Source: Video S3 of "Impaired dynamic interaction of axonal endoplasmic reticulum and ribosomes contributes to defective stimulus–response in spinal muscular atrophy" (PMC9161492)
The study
The authors culture motoneurons from a mouse model of spinal muscular atrophy and examine the endoplasmic reticulum (ER), ribosomes and responses to the growth factor BDNF in axon terminals.

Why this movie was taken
It belongs to a live-imaging comparison of ER in axonal growth cones of Smn-deficient and control motoneurons. This one shows the growth cone core of a Smn−/−;SMN2tgtg motoneuron (no mouse Smn, human SMN2 transgene). Cells came from the lumbar spinal cord of E13.5 embryos and were cultured for 6 days. The single grey-scale channel is mCherry-KDEL, an ER marker delivered by lentivirus; brighter means more marker signal. Epifluorescence, 60× objective, 37 °C, in Tyrode's solution with 5 ng/ml BDNF. The stated imaging was one frame every 2 s for 15 min; the file has 271 frames, fewer than that implies, so use the printed clock (00:00 to 15:00, read as min:s). One panel, no scale bar visible in the first and last frames. The control is in a separate movie.

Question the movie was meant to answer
Does the ER in the growth cone core move or change shape over 15 min in this genotype, and how much?

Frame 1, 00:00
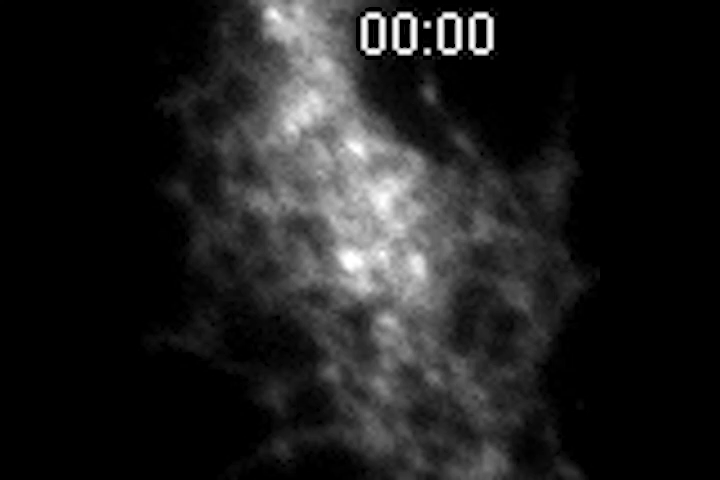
The growth cone at the end of this motor axon holds its own endoplasmic reticulum, a continuous membrane network that stores calcium, makes lipid and can support local synthesis of membrane and secreted proteins. mCherry-KDEL fills its lumen. In other neurons, motors and growing microtubule tips pull ER tubules outward, while actin and its retrograde flow shape how far they reach into the periphery. BDNF acts through TrkB on actin, calcium and local translation; here it is in the bath, so we watch ongoing behaviour rather than a before-and-after response. Smn loss is known to disturb axonal actin mRNA supply and local translation, so the question is whether ER in this core still remodels over 15 min.

At the start, the ER is well supplied to the terminal: a dense trunk, probably continuous with the axon shaft, widens into a core with several intense patches, where tubules or sheets are probably crowded or the cytoplasm is thicker, which epifluorescence cannot separate. Around it, a dimmer, looser meshwork with unlabelled gaps spreads sideways and distally, and fine extensions reach the margin. The lumen marker has therefore entered peripheral ER despite Smn deficiency. One frame says nothing yet about movement; the core patches and meshwork gaps will be the landmarks.

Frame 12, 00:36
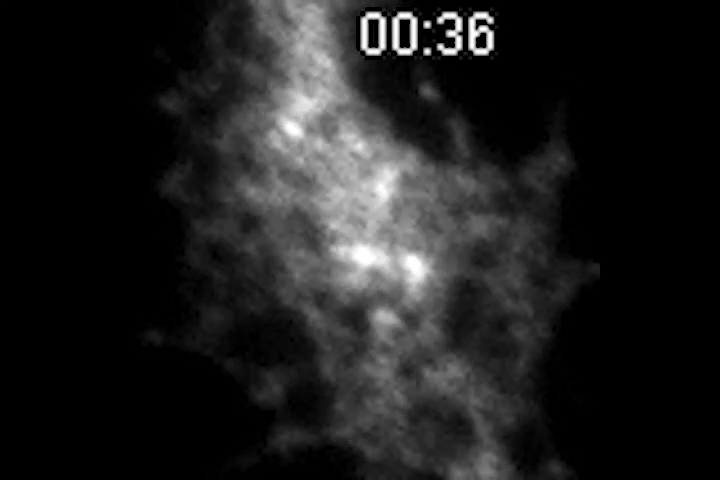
The ER in this Smn-deficient core is remodelling within seconds, but locally: membrane is redistributed inside a network whose overall layout holds. The distal pair of dense patches stays in place across the 36 s, yet one of them spreads sideways toward its neighbour to form a short bar, while the middle patch keeps its position and changes outline. Near the axon entry, the dense ER is less stable: the most proximal spot is gone, and the next patch breaks up and regroups, ending with a compact spot on its distal side.

Tubules sliding along microtubules, fusing and retracting probably cause this, with crowding or local sheet formation making the bright spots; small focus changes could contribute to brightness alone. In the periphery, the fine strands and meshwork gaps shift shape, but the margin neither advances nor withdraws clearly. So Smn loss has not frozen the ER here; whether it has slowed it needs the control.

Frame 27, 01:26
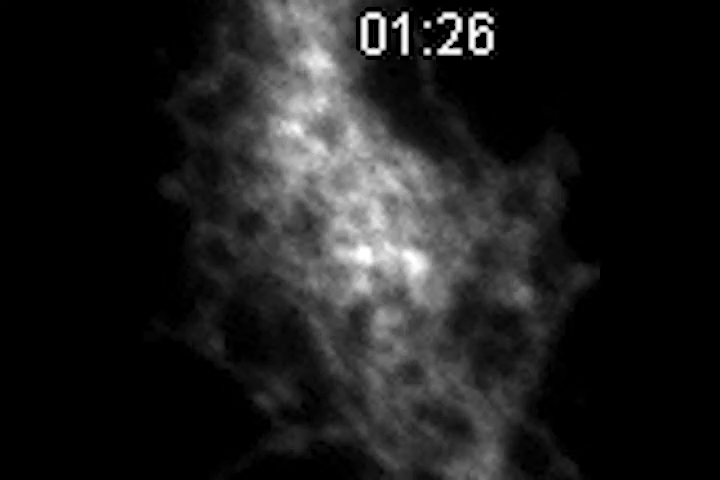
The ER keeps its dense distal pair in place while the membrane between it and the axon entry opens into a looser mesh, so stable and labile ER sit side by side in this core. The middle patch, a landmark until now, broadens, briefly condenses, then disperses after about 01:00 into small loops and strands. Near the axon entry the compact spot weakens, and an unlabelled gap beside it becomes a clear, ER-rimmed hole. Tubules probably slide and re-fuse around a space that may hold an organelle such as a mitochondrion, though a focus shift could sharpen such holes too.

The distal pair changes outline but hardly moves, which suggests anchoring, perhaps to stable microtubules. In the lateral periphery, ER brightens locally from about 01:00, while the fine ER tip reaching from that flank, beside the thin side process, shortens from about 00:50 and is nearly gone by 01:26; the ER beads in the side process also dim by 01:00. ER is thus being withdrawn from thin protrusions, by tubule retraction or with the protrusion itself, although the rest of the margin holds. A new bright patch in the trunk at 01:26 could be membrane arriving from the axon or local crowding; one frame cannot tell.

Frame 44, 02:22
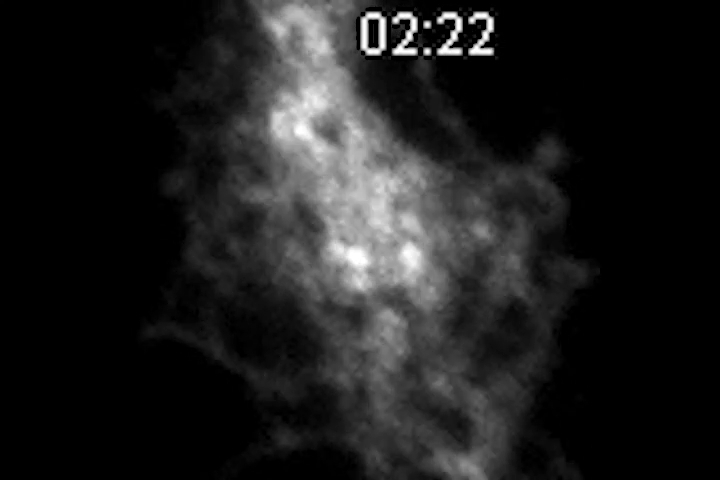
The ER in this core now looks like a network whose preferred sites outlast the membrane occupying them. The distal pair is less fixed than I suggested: its two patches draw closer around 01:36 without fusing, then one largely disperses by 01:52 while its partner stays bright, and by 02:22 it has re-formed close to its old place. Recurrence there points to a local scaffold, perhaps microtubules, that repeatedly gathers mobile tubules, rather than a permanently anchored clump.

Near the axon entry, the ER-rimmed hole persists although its rim is rebuilt: membrane condenses on one side, becomes a hook by 01:46, splits into two spots and ends as a thicker border. This favours a real space, possibly organelle-filled, over a passing focus change. The trunk patch fades without a traceable path into the core, so local crowding explains it at least as well as delivery. Peripheral ER keeps rearranging, with little net change at the margin.

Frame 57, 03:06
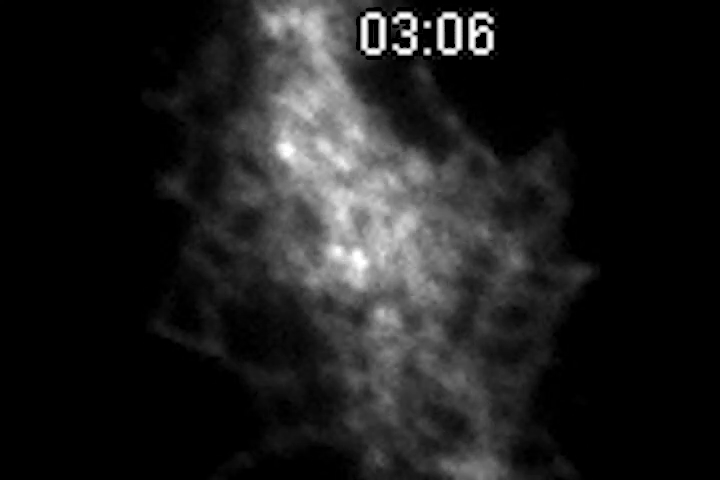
The ER in this core keeps swapping open and crowded regions while its layout holds. The distal pair now behaves asymmetrically: one patch stays dense throughout, changing only its outline, whereas its partner stretches along the axon axis by 02:30, compacts again by 02:46 and disperses between 02:52 and 03:00. Membrane is probably held more firmly at the first site, while tubules repeatedly gather and loosen at the second.

Near the axon entry, new dense spots form on the distal side of the hole by 02:36, and the hole then narrows and largely fills by 03:06. That weakens my case for a fixed organelle there: either its occupant moved or this was a transient mesh gap. A smaller hole opens just proximal to the distal pair from 02:52. The brightest proximal spot shifts distally after 03:00 while its neighbours barely move, which suggests local sliding or regrouping rather than whole-core drift. Peripheral strands reshape with little net advance.

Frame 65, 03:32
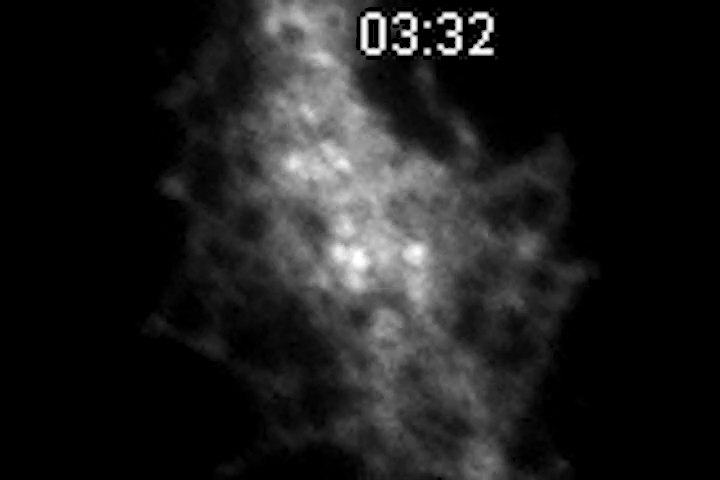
The ER gathers again at the second distal site, the third time membrane has collected there, which strengthens the idea of a lasting scaffold over a chance clump. A focus appears in the loosened mesh by 03:10, compacts by 03:20 and holds there, then shifts distally between 03:22 and 03:32, ending beside its dense partner with a short tail. The partner barely moves, so this is local sliding or regrouping, probably along microtubules, rather than drift of the whole core; a distal return of membrane by fusion and crowding would look similar.

Near the axon entry, the ER spot that had begun shifting distally links with its neighbours into a closed loop at 03:10, which breaks into a patch cluster by 03:16. The small hole proximal to the pair fills by about 03:20, again the behaviour of a transient mesh gap. Another ER-rimmed hole becomes clear in the trunk from 03:16 and lasts to 03:32. Peripheral strands bend and brighten locally, but the margin shows little net advance.

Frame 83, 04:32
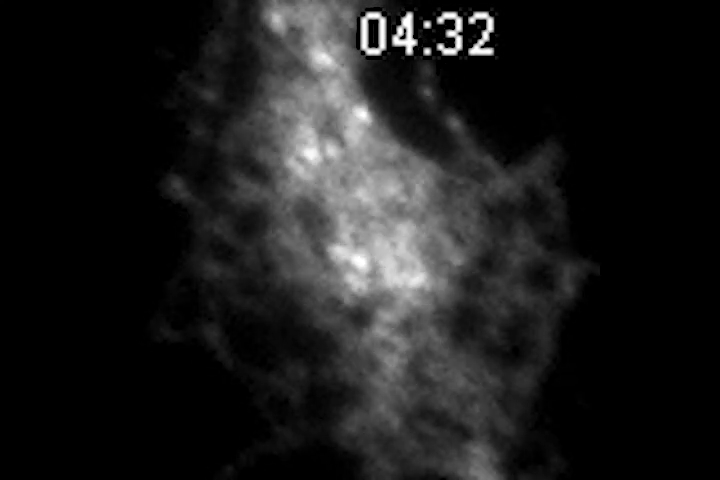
The ER keeps remodelling without spreading outward, and its two distal sites still differ in how firmly they hold membrane. The second site unfolds into a bar reaching toward its partner by 03:42, contracts to a smaller patch by 04:12, brightens and compacts by 04:22, then opens into a broad mesh by 04:32. Its partner persists throughout, densest around 04:02, but ends thinner and more divided, so even this site is only relatively stable. Tubules probably loosen and re-gather around a shared scaffold.

Near the axon entry, dense ER disperses by about 04:12 and regroups into a compact cluster by 04:32; a separate focus appears at the core's edge by 04:22 and remains. An unlabelled gap beside the stable distal patch lasts all minute, making an organelle-filled space plausible there.

In the thin process alongside the axon, the ER becomes a narrower, beaded strand visibly continuous with the lateral meshwork, perhaps a tubule drawn taut. The margin makes little net advance.

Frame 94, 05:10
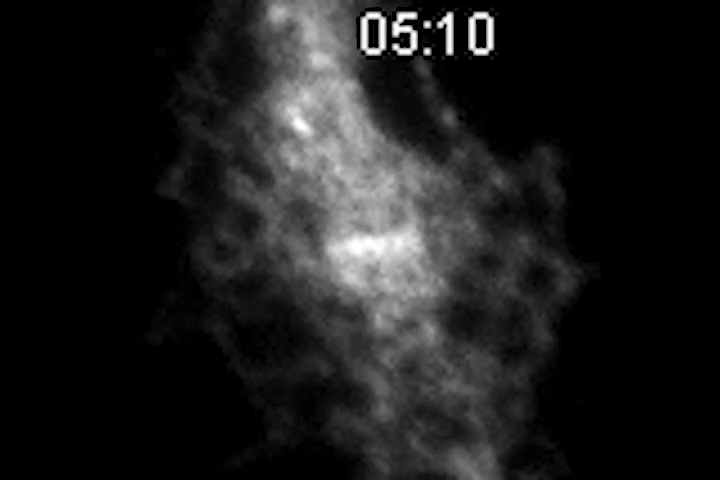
The ER's two distal sites now join into one dense band, so they behave as parts of a single gathering region rather than independent clumps. The loosened second site condenses by 04:40 and briefly bridges to its partner, separates again by 04:46, and brightens into a compact patch at 05:02. By 05:10 membrane forms a continuous bar across the core, with looser mesh distal to it. The bar runs across the axon axis, so sliding along axial microtubules alone would not easily explain it; looped microtubules, actin or a local ER sheet could. A short-lived focus just proximal to the second site around 04:52–04:56 might have fed it, but its path is not traceable.

Near the axon entry, the core-edge focus reported as remaining disperses by about 04:52. The neighbouring cluster unfolds into a strand along a re-opened hole at 04:46, and dense ER ends as a short rod. The gap beside the distal pair persists with varying contrast. At the growth cone's distal margin, away from the side process, a fine ER strand visible since the start fades out between about 04:50 and 05:10, by withdrawal or thinning below detection; elsewhere the margin barely moves.

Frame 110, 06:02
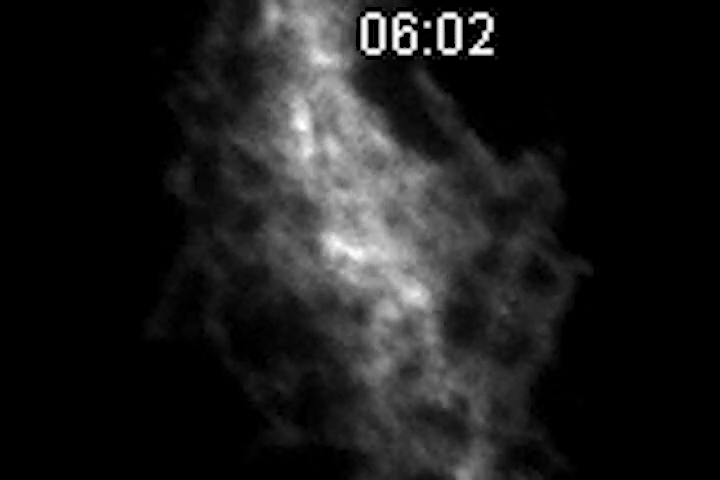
The ER's transverse band proves unstable, and its membrane redistributes within seconds. Evenly dense only at about 05:10–05:13, it becomes an uneven bridge: the densest patch lies at the labile end at 05:16, and by 05:20 on the persistent side, with an oblique strand reaching back across the core. Membrane may have slid along that strand, though dispersal at one end and crowding at the other within 4 s would look the same. The ER curves into a cup around 05:26 and is a lumpy bar again at 05:32. From about 05:50 membrane at the labile end lies farther distal, so the arrangement tilts toward the axon axis, and by 06:02 it has resolved into two unequal accumulations: a dense patch at the persistent site and a compact focus distal to the labile one. A mobile bridge fits this better than a lasting sheet.

Near the axon entry, the short rod holds its place for most of the interval, then lengthens along the axon axis by 06:02, perhaps as its tubules align with microtubules. A trunk focus peaks near 05:46 without traceable delivery into the core. ER in the thin side process loses its beads and becomes a smoother strand. The pointed distal flank thins to faint strands, with little net advance elsewhere.

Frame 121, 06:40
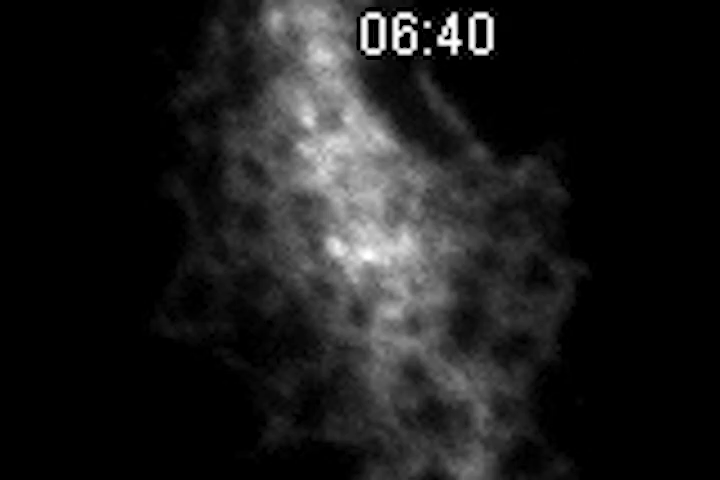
The ER rebuilds its transverse band about 80 s after the first, so this arrangement recurs, which favours a lasting local organizer over chance overlap. The distal focus seen at 06:02 loosens into mesh by 06:16 and regathers by 06:20. Between 06:22 and 06:26 dense membrane appears farther proximal, level with the persistent site, and the two join into a bar by 06:32. The bar is still continuous at 06:40, brightest on the persistent side. Membrane may have returned toward the axon by sliding or actin-driven flow, but a change this abrupt, with no intermediate position seen, is equally compatible with dispersal in one place and crowding in another.

Near the axon entry, the lengthened rod splits along the axon axis by 06:10. Its proximal spot stays compact but dims, while its distal part spreads into broad mesh, so the alignment I proposed did not last. Distal to the band, the ER ends as strands around clearer gaps. The margin again shows little net advance.

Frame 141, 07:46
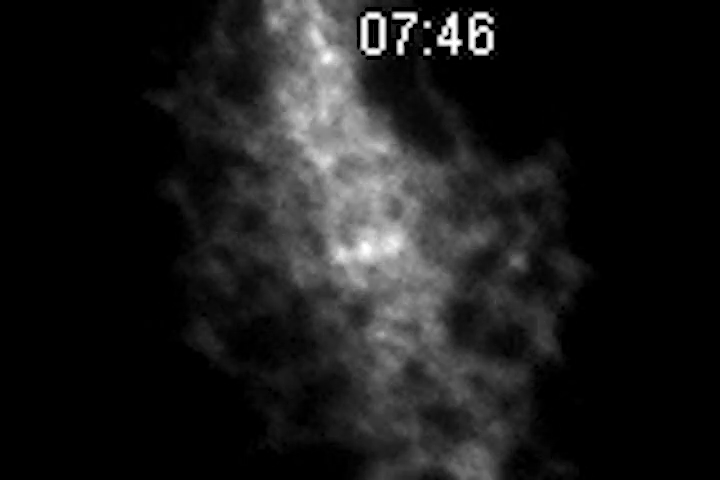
The ER keeps its transverse band for the whole 66 s, so this second band far outlasts the first. Membrane inside it still moves: the densest part shifts along the bar, separates into three spots by 07:36, and is compact again at 07:46. A stable organizer with mobile contents, perhaps looped microtubules or actin, fits better than a rigid ER sheet.

Near the axon entry, the ER is much less stable. Its spots scatter by 07:02, line up along one side of the core by 07:22, condense by 07:36, then loosen again around small gaps.

Peripheral ER is also active, with a focus on one flank at 07:36 and another on the opposite flank at 07:46, too separate to link. By 07:46 a pointed extension reaches outward beside the axon entry while ER farther distal on that flank has drawn inward, so local gains and losses roughly balance. ER in the thin side process dims from about 07:00, through thinning, withdrawal or defocus.

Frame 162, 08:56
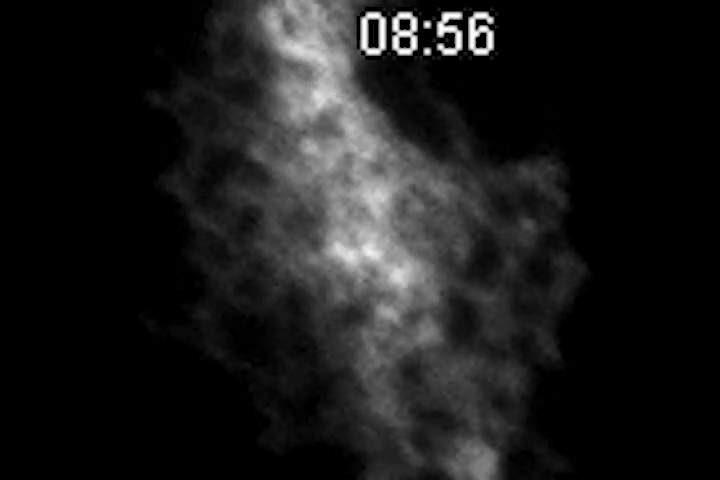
The ER's transverse band now comes apart at one end, so the organizer I inferred does not hold the whole bar equally. The band stays continuous to about 08:16, then breaks within about 4 s: by 08:20 dense membrane lies just distal to the end nearer the thin side process, while the opposite end keeps its place. By 08:56 the accumulations form an oblique, broken chain. Membrane probably slid distally along microtubules at that end, though loss at one spot and crowding at another would look the same.

Just proximal to the band, ER thickens into an axial strand by 08:56, beside a rounded, looser domain.

Near the axon entry, ER closes into a clear ring around a gap at 08:06, gathers into a compact patch at 08:20, disperses by 08:32, and by 08:56 forms an oblique strand in the trunk, with a gap distal to it clear since 08:46. The lateral focus seen at 07:46 is gone by 08:00. A faint ER extension pokes out where that flank had drawn inward, with little net advance.

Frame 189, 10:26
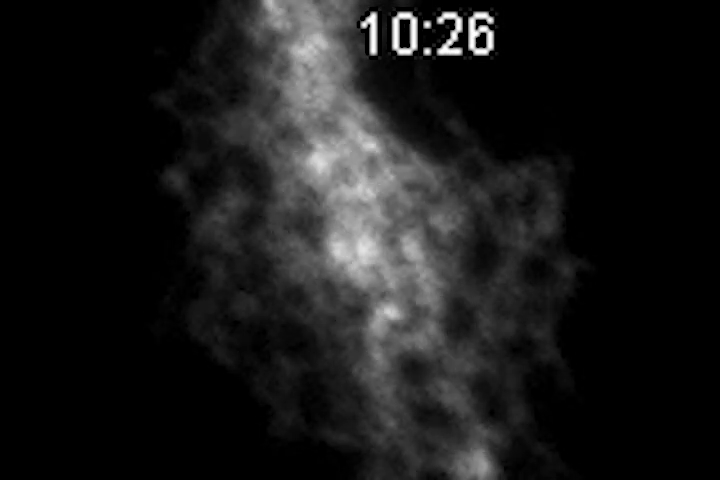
The ER holds on to its persistent distal site while the rest of the broken band lets go, so anchoring in this core is uneven. Dense ER stays there through the 90 s, drawn out as an oblique streak around 09:16–09:22, then as two adjoining spots that merge briefly around 10:12 and separate again. Membrane at the labile end loosens into an arc and then mesh; by 10:26 the ER there forms a separate strand running along the axon axis. A shift from crosswise crowding to alignment with microtubules is plausible, though the earlier rod's alignment did not last.

Just proximal to the band, the ER condenses from 09:40 into a compact focus, holds it to about 10:12, then disperses into fine mesh by 10:26. Near the axon entry, ER arches around a gap at 09:56, fills it by 10:12, and ends as a dense patch on the flank away from the side process.

Distal to the band, membrane gathers from about 09:02 into a small accumulation, hooked at 09:56 and again at 10:26. It occupies nearly the same spot as a fainter focus in the first minutes, so this is probably another recurrent gathering site. One thin distal-flank extension disappears; peripheral ER otherwise reshapes without net advance.

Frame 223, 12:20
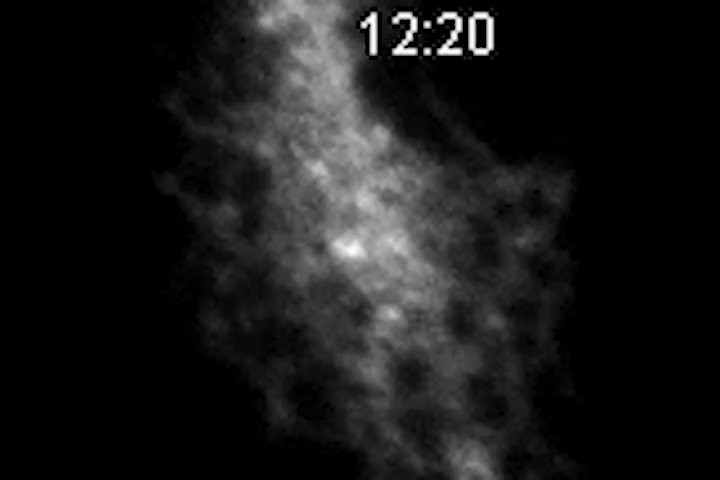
The ER concentrates at its persistent distal site while membrane across most of the core spreads into finer, more even mesh, so this remains the strongest gathering point. Its two spots join into a short transverse bar by 11:02 and stay dense there to 12:20. At the labile end, the axial strand does not last, and patchy mesh lies beside the bar at the end.

Just proximal to that end, ER curls into a ring around a gap by 10:46, opens to a hook at 11:02 and loses its outline by 11:22. A smaller loop forms nearby at 12:00; tubules fusing around a transient space would explain both. Near the axon entry, the flank patch breaks up, a crosswise arch forms at 11:22, then only separate spots remain.

The hooked distal accumulation shrinks, disperses around 11:42 and returns as a compact focus by 12:20, so membrane collects at that site again. ER in the thin side process remains a faint, continuous strand, at roughly a third of its 06:40 signal after allowing for bleaching, so its fading was thinning or defocus rather than complete withdrawal. By about 12:00 the ER outline draws inward by a few per cent of the field width on the distal flank away from the side process, and a pointed tip on the opposite flank shortens too. Peripheral ER, or the cytoplasm holding it, is being pulled back or losing support.

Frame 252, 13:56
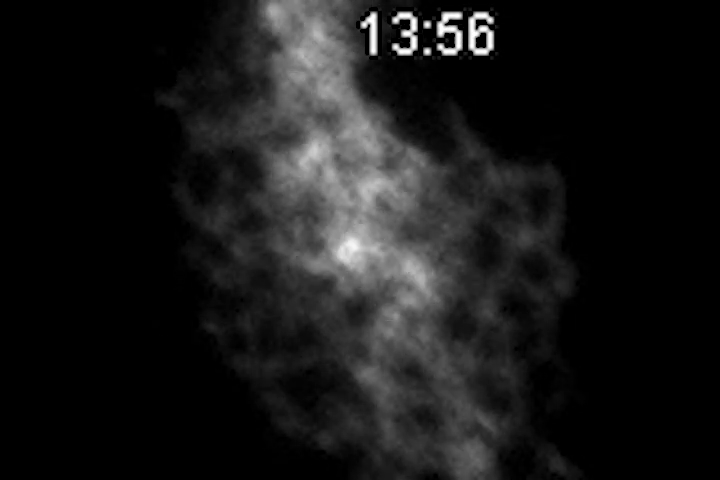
The ER loosens and rebuilds its persistent distal site without moving it, further support for a local anchor with exchangeable membrane. The dense bar lasts to 13:22, breaks into a cluster of small spots by 13:40, then re-condenses by 13:56 into a rounded patch. An arm from it now reaches an oblique accumulation at the labile end, recalling the chain of 08:56. Tubules probably re-gathered along the same scaffold, though local crowding at both ends would look alike.

Between this chain and the axon entry, membrane encloses a gap around 13:06, loses that loop, and arches around another by 13:56. Near the entry, two flank spots become distinct at 13:40 and are replaced by one dense patch at 13:56, perhaps by fusion. The distal focus spreads into looser mesh, so the second gathering site holds membrane only intermittently.

In the thin side process, visible ER shortens to a tapered spur, by withdrawal or defocus. Small margin shifts elsewhere roughly balance.

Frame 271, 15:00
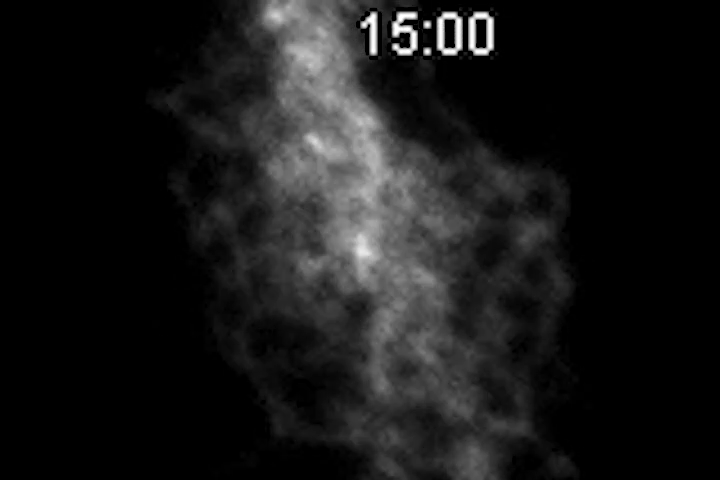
The ER ends the recording still remodelling, now arranged more along the axon axis than across it. The persistent site stays dense to 14:26, stretches into an axial streak by 14:40, dims in a broader cluster at 14:50, and is compact again by 15:00, slightly toward the labile end. The arm joining the two sites is lost; instead, a strand runs from the axon entry to the persistent patch, and another extends distally. Alignment with microtubules is plausible, but earlier axial strands proved temporary.

Near the entry, the flank patch shrinks to a short rod by 14:26 and holds its place, while ER-rimmed gaps beside it have closed by 14:50. A faint strand again extends along the thin side process, so the shortening at 13:56 was reversible or partly defocus.

Over 15 min, this Smn-deficient core keeps mobile, reshaping ER around a roughly stable gathering site, while the peripheral ER does not advance and ends somewhat drawn in on both flanks. Whether Smn loss reduces that movement requires measurement against the control.

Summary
The ER in this Smn-deficient growth cone constantly rearranges while its overall layout persists. mCherry-KDEL shows a dense trunk from the axon, a crowded core and a looser peripheral mesh. Tubule sliding, fusion and local crowding probably drive the changes, with microtubules and actin as likely guides; neither is labelled.

Within 36 s, core patches had changed outline. One distal site held dense ER for most of the movie, shifting by less than 3% of the field along the axon axis, while its neighbour dispersed and refilled repeatedly (01:52–04:32). Membrane joined the two as a transverse band at 05:10, which became uneven within seconds and had tilted apart by 06:02. A second band lasted from about 06:32 to 08:16, then broke at one end within about 4 s. Even the persistent site fragmented at 13:40 and re-formed by 13:56. By 15:00 the ER lay mainly along the axon axis. Near the axon entry, patches and holes turned over throughout. The periphery did not advance: a fine ER tip beside the side process shortened by about 01:26, a strand at the distal margin faded around 05:00, and both flanks drew inward by about 12:00.

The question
ER in the core clearly moves and changes shape: the 00:00 pair, the loosened second site at 03:06, the oblique accumulations at 06:02, the long-lasting bar at 07:46 and the axial arrangement at 15:00 are different configurations of the same region. Changes occur within seconds to tens of seconds, mostly internally, around a roughly fixed gathering site. As a measure of how much, the fine ER pattern of the core keeps about 0.89 of its frame-to-frame similarity after 10 s and 0.65 after 60 s. The one control movie gives 0.88 and 0.60, so this pair shows no large slowing of core ER by Smn loss. Over several minutes the control pattern changes more, but that growth cone also drifts more, which could account for it. One cell of each kind, without a scale bar, cannot settle a modest difference, and focus and contrast differ between them. BDNF's contribution cannot be separated without a period before its addition.

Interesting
1. Dense ER returns to the same distal site from 00:00 to 15:00, and a weaker focus distal to it also recurs in one place. Microtubule loops, actin structures or membrane contacts may gather exchangeable membrane there. I am fairly sure of the recurrence, unsure of the cause. Dual imaging with microtubule or actin markers, photobleaching recovery of an ER membrane marker, and mild nocodazole or latrunculin would test it.

2. Some gaps are brief (the small hole at 03:06 fills by about 03:20), yet an unlabelled space just distal to the persistent site recurs at nearly the same place through most of the movie. It may hold a mitochondrion or another organelle. Confidence is moderate that the gap lasts, low on its contents; mitochondrial and endosomal labels with confocal imaging would tell.

3. ER on the distal flank away from the side process ends closer to the core, by roughly a tenth of the field width, mostly after about 09:30, and the opposite flank also draws in. This could mean loss of tubule support or cytoplasmic retraction. Total signal falls by about a quarter, probably by bleaching, but the inward shift remains after correcting for that. Confidence is moderate that it is real, low on its cause, since defocus could hide faint tips. A plasma-membrane marker, compared across many control and Smn-deficient cones, would test it.

